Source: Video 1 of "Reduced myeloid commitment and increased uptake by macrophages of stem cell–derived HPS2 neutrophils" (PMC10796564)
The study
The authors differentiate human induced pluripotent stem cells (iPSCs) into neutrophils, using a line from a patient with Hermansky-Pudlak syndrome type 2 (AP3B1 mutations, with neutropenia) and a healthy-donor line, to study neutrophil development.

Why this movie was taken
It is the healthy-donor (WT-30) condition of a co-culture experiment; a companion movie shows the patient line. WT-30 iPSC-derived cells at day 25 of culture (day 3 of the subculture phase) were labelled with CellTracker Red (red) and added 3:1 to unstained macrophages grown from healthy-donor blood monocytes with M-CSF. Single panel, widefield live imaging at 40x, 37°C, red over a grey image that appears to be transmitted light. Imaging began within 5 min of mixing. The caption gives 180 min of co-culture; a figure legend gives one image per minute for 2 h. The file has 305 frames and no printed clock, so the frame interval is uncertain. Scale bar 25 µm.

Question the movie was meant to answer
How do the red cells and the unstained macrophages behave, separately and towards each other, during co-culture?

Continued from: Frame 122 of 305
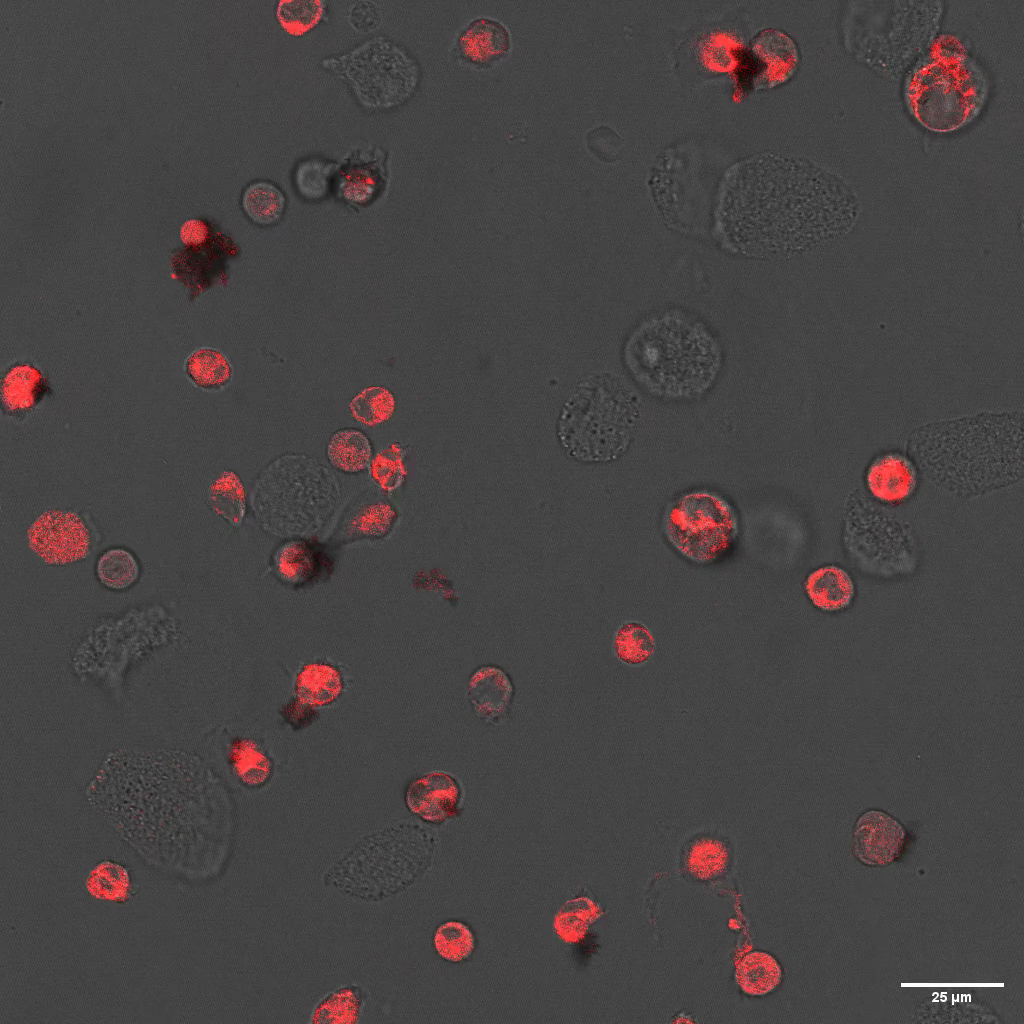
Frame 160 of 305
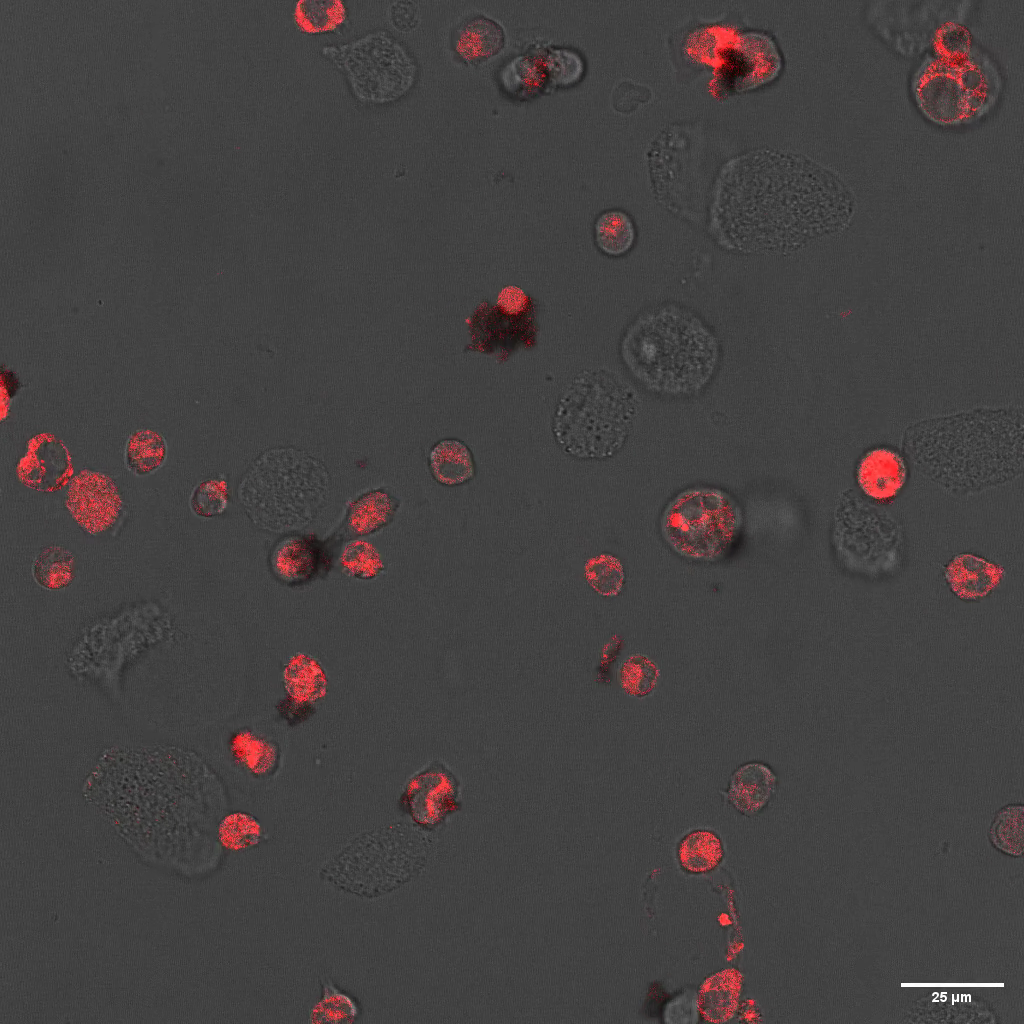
Adhesion now separates the cells into carried and crawling groups. Dark debris with an attached labelled body drifts about 75 µm rightward, and several round labelled cells without fronts travel roughly 65–85 µm the same general way, at a fairly steady 2 µm per interval. Gentle medium flow probably carries weakly attached cells, so I now favour drift over towing for the upper-left cluster.

Other cells keep gripping and crawling. One at the far left surges, reverses, then ends about 25 µm away, against the drift. Another skirts the lower edge of the large lower-left macrophage, fastest around frames 135–147, and stops at its opposite border.

The gathering around the left-hand macrophage loosens as two cells leave, one by about 70 µm, weakening the attractant idea. A remaining cell pales beside a stretched neighbour, then regains dye, again favouring height change. Another labelled cell stays wedged between the right-hand macrophages. These macrophages hold position, with no visible uptake.

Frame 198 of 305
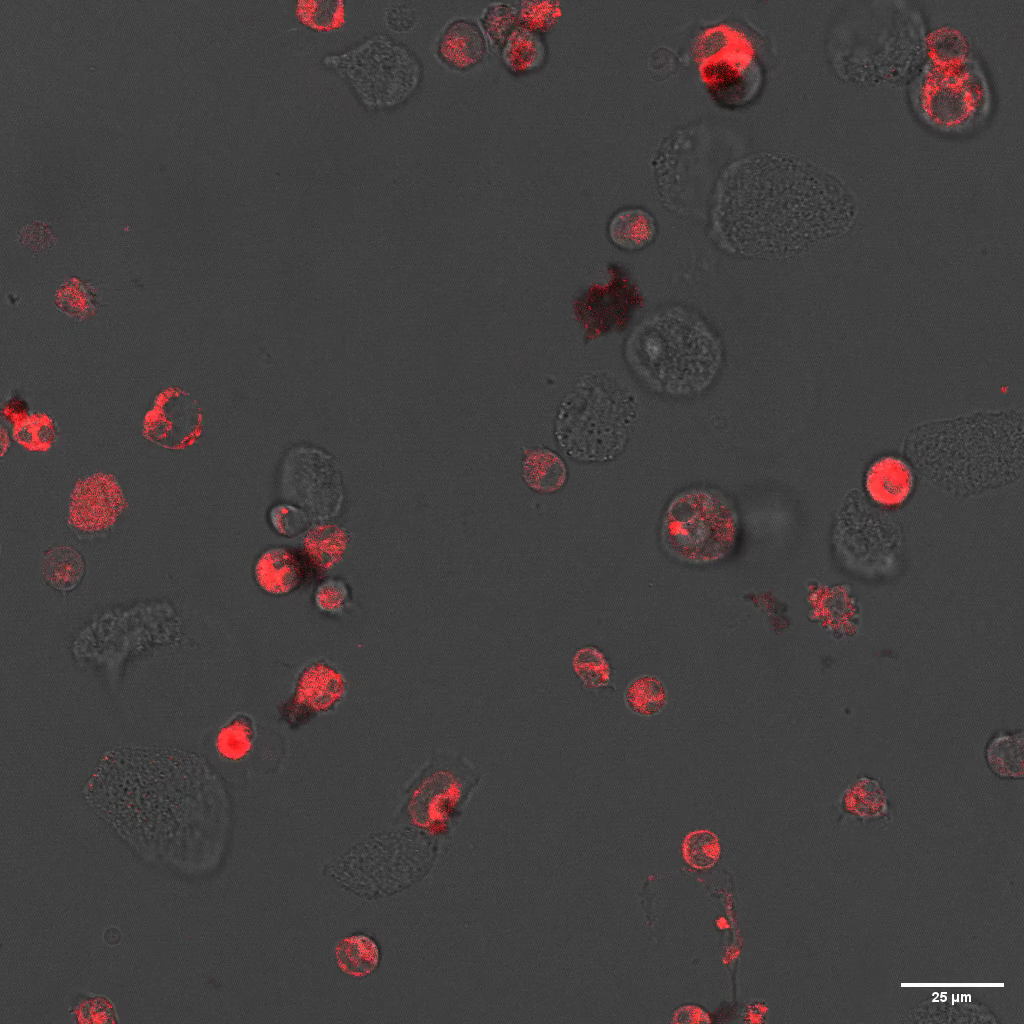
A labelled cell now passes right through a macrophage's footprint and comes out intact. The cell at the large lower-left macrophage moves along its lower border, lies wholly within its outline at frame 179, and is outside by frame 185, ending about 50 µm away. It probably crawled over or beneath the macrophage, so overlap alone is not uptake. Fine labelled specks in that macrophage were present before the crossing and could be adherent or ingested fragments.

The left-hand macrophage narrows from about 22 to 15 µm after two labelled cells reach its side, probably by retracting its edge. At frame 198 a mostly pale cell with a small patch of dye lies against it. Its dye was clear until frame 196 and faded within one interval, so tilt or height change is likeliest, with dye loss and early engulfment still possible.

At far left, a large labelled cell beside a spread neighbour swells around a dye-free compartment that squeezes its dye into a crescent. A growing vacuole or bleb could do this; injury is possible.

The dark debris stalls beside a central macrophage by about frame 173 and soon loses its labelled companion, with no matching dye in the macrophage. Neighbouring cells also slow, but others travel 50–60 µm in different directions, consistent with adhesion and crawling superimposed on uneven drift.

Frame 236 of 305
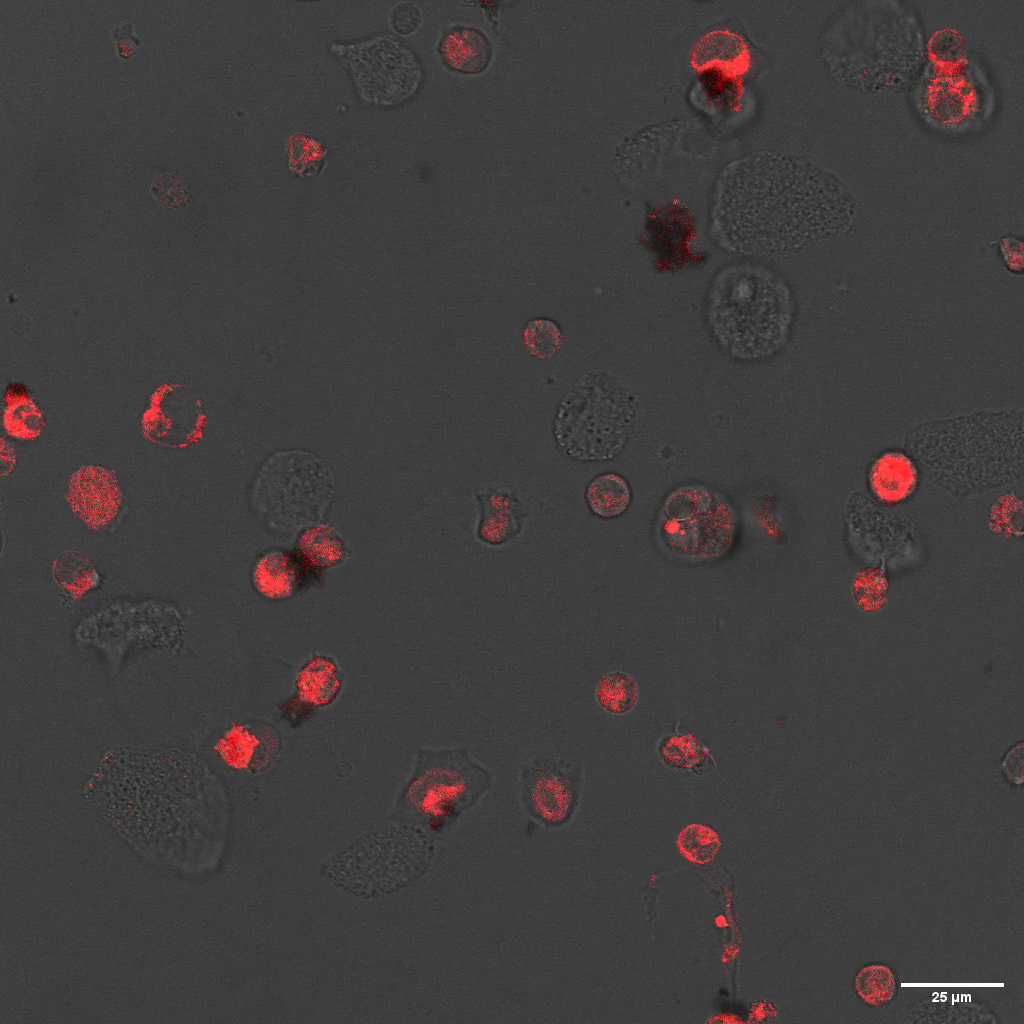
The possible engulfment at the left-hand macrophage resolves as another harmless contact. The mostly pale cell there regains dye at frame 203, moves off, and ends as a labelled cell about 75 µm away. This makes early uptake or lasting dye loss unlikely. A second labelled neighbour also crawls away, about 45 µm, and the macrophage rounds out from about 15 to 20 µm wide, so its narrowing was reversible, probably edge retraction followed by respreading.

A macrophage now migrates too. The upper, vacuolated cell of the central pair leaves its stationary partner and glides about 20 µm, mostly after frame 218, at roughly 0.7–1.2 µm/min, much slower than the labelled cells. It parts from the dark debris without eating it.

Other labelled cells still search without clear direction. A ragged cell crosses to a round labelled cell, touches it around frame 223, then backs off. Another covers about 70 µm to the crescent-shaped macrophage, where a thin process of uncertain origin links them. Against the small lower macrophage, a labelled cell keeps a broad, angular, dye-poor lamella, probably by actin-driven extension.

Above the large lower-left macrophage, a bright labelled cell grows a faint, dye-filled balloon from about frame 205, possibly early injury. Some contacts last, including that of the wedged cell, yet no uptake is visible.

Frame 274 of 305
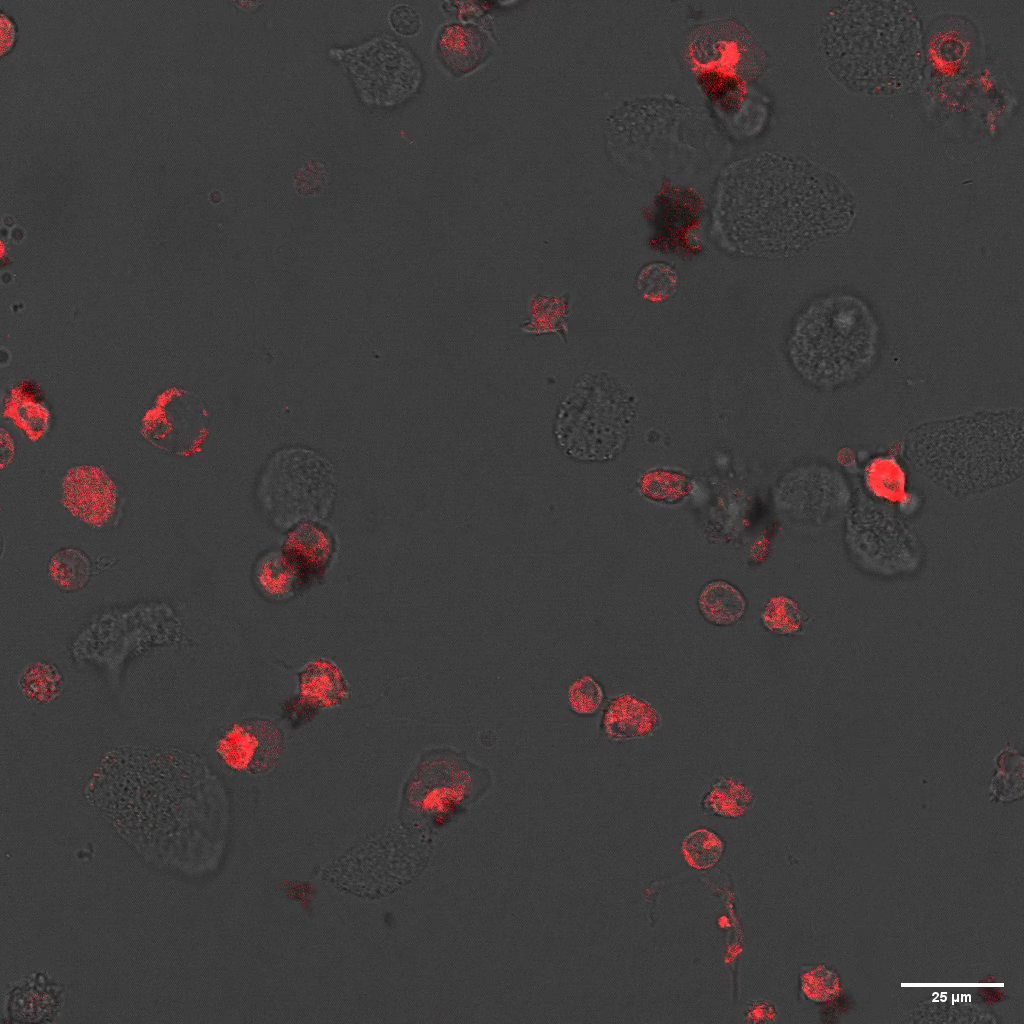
Both of the unusually large labelled cells in the field break up, the strongest case for death so far. The vacuolated one near the right-hand macrophages is intact at frame 246, loses its smooth outline by frame 249, and by frame 261 only granular, bleb-like remains with little dye are visible. The other, at the upper right, dissolves into scattered labelled fragments over frames 261–266, leaving its small partner with a faint halo. Because neither set of remains regains its shape or dye, membrane rupture is likelier than the height changes behind my earlier false alarms; the cause is unknown.

The unstained macrophage that had hovered out of focus beside the first cell spreads against its remains from about frame 251, but no matching dye appears inside it. Motile labelled cells touch the remains at both sites and leave, and another reaches the first remains by frame 274. Attraction to damage signals is possible, but drift and chance could also bring them together.

The bright wedged cell, round through frame 270, throws out pale blebs from frame 272, yet remains outside both macrophages. Near the top, another labelled cell swells a faint, dye-filled balloon. The vacuolated macrophage glides a further 20 µm or so past all this. No uptake of a whole cell or of the remains is visible.

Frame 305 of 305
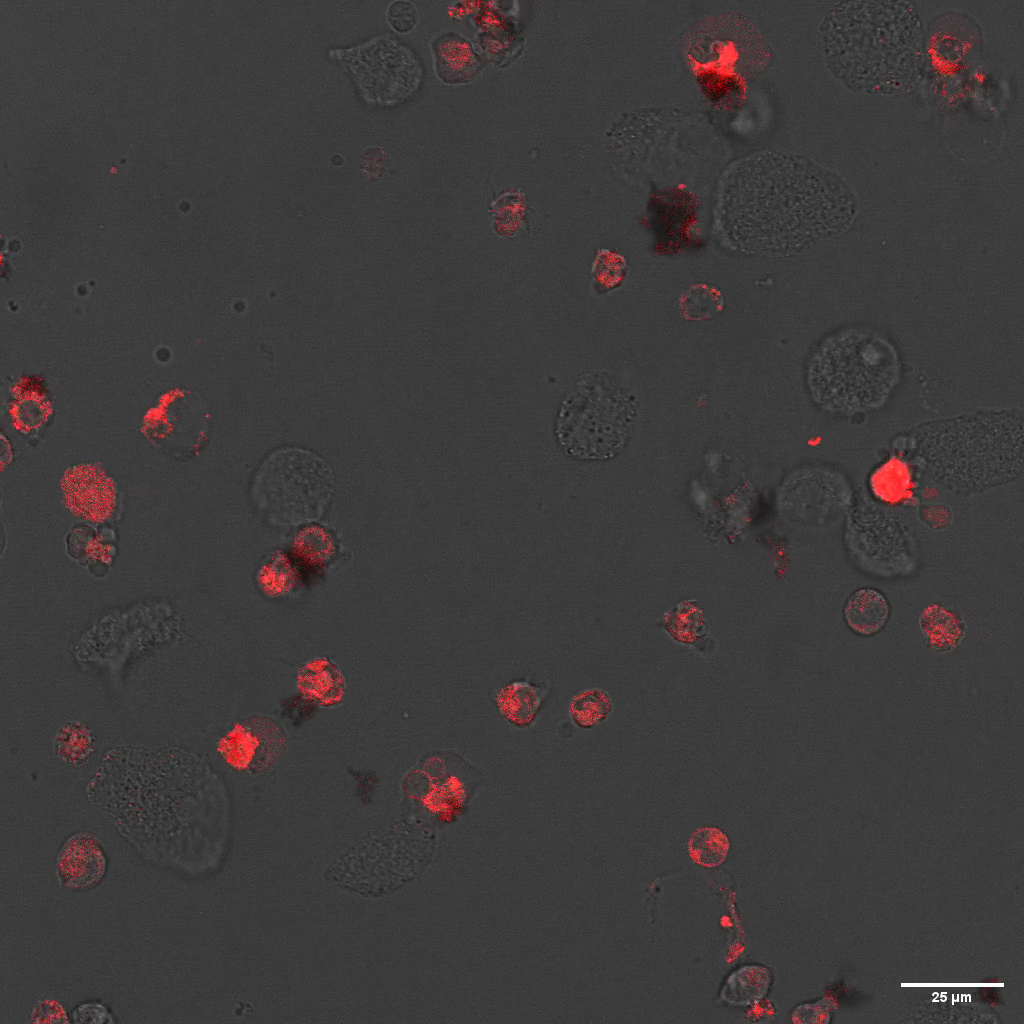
The labelled cells still crawl freely, while a few more now look as if they are dying; neither group is visibly eaten. The cell that had reached the first large cell's remains leaves, ending about 55 µm away, which weakens the idea of attraction to damage signals. Both sets of remains persist. The unstained macrophage beside the first gains no dye; the macrophage-like cell beside the second carries fine labelled specks, but it had such specks at frame 1, long before the break-up.

The wedged cell stays bright but becomes knobbly, with small labelled bodies nearby. This supports blebbing with its membrane still retaining dye, though those bodies could have drifted in. At far left, another cell breaks out in several distinct blebs from about frame 292, which looks more like apoptosis than a height change, and a labelled neighbour above it becomes blebbed soon after.

A weakly labelled cell crosses about 80 µm from the right edge toward the bottom, against the drift, so it is crawling. Near the lower centre, one cell rounds its stationary labelled partner and separates, while two others shift 35–40 µm rightward together, probably carried by flow. The macrophages mostly hold position. In this field, repeated and even prolonged contact ends without clear engulfment, although small ingested fragments cannot be excluded.

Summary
Labelled iPSC-derived cells explored the surface among more sedentary macrophages, and contact usually ended in separation. If 305 frames span 180 min, each interval is about 35 s. During frames 1–21 (0–12 min) many labelled cells settled, spread and crawled. Through about frame 120 (70 min) they alternated short surges with rounding, probably as actin-driven fronts formed and collapsed and contraction retracted the rear. In other neutrophil studies, myosin contraction under RhoA retracts the rear (PMC3808352). Lobed, dye-free nuclei deformed with the cells (frame 62).

By frames 122–160 (71–94 min), passive drift of weakly attached cells was superimposed on crawling. One cell crossed a macrophage's footprint and emerged intact (frames 179–185, about 105–109 min). Most macrophages stayed put, but the vacuolated one of the central pair migrated away after about frame 200 (117 min), ending about 45 µm from its frame-122 position. Both unusually large labelled cells broke up, one from frames 246–249 (about 145 min) and the other at frames 261–266 (153–156 min). From about frame 205 (120 min) several labelled cells grew faint, dye-filled balloons or, later, blebs, while others still crawled to the end.

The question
The movie answers this partly. Separately, the labelled cells are motile, intermittent and without an obvious common direction (frames 5–62), whereas most macrophages remain spread and remodel slowly. Towards each other, labelled cells touch, skirt and leave macrophages (frames 5–8, 179–185, 198–236); one stays wedged between two of them for much of the movie (frames 122–305). I saw no clear engulfment of a whole cell, even beside the remains in frames 261–305. By contrast, in the companion patient movie labelled cells clump early beside macrophages: large clumps hold roughly a third to a half of the labelled area, against none to a fifth here, where it is single large cells or a few touching ones.

Uptake of small fragments is unresolved: fine labelled specks lie in the lower-left macrophage and in the upper-right macrophage-like cell from frame 1 to the end, but not in the central pair. One focal plane, height-dependent dye loss, drift and no death marker limit the answer. Labelled signal also falls by more than half over the movie, and similarly in the patient movie, so general fading is probably bleaching rather than dye leaving the cells. One field per line cannot establish a patient difference.

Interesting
1. Late blebbing cells and remains lie beside macrophages uneaten (frames 261–305). Clearance may be slow, or "eat-me" signals absent or blocked; viable cells are protected by CD47 (PMC9947010). I am fairly sure of the blebbing, less sure of death and unsure of the cause. Similar ballooning appears in the patient movie, so culture or light stress is possible. Annexin V, a membrane-impermeant DNA dye, a pH-sensitive uptake dye and a no-macrophage control, with longer imaging, would test this; unlabelled and less-illuminated controls would check dye or light toxicity.

2. The unusually large labelled cells develop big dye-free compartments (frames 21–122), and both break up within about 20 frames of each other. They could be monocyte- or macrophage-like cells, or precursors, in the culture. The size difference is clear, the identity a guess. Lineage markers, nuclear staining and an endosomal dye would help.

3. A labelled strand near the bottom settles into focus at frames 66–68, is pulled into a new position by a crawling cell (frames 75–87), and persists to frame 305. Because it arrived already formed, it may be membrane debris or extracellular DNA rather than a retraction fibre made on the spot; its origin is uncertain. Membrane and DNA dyes and DNase treatment could separate these.

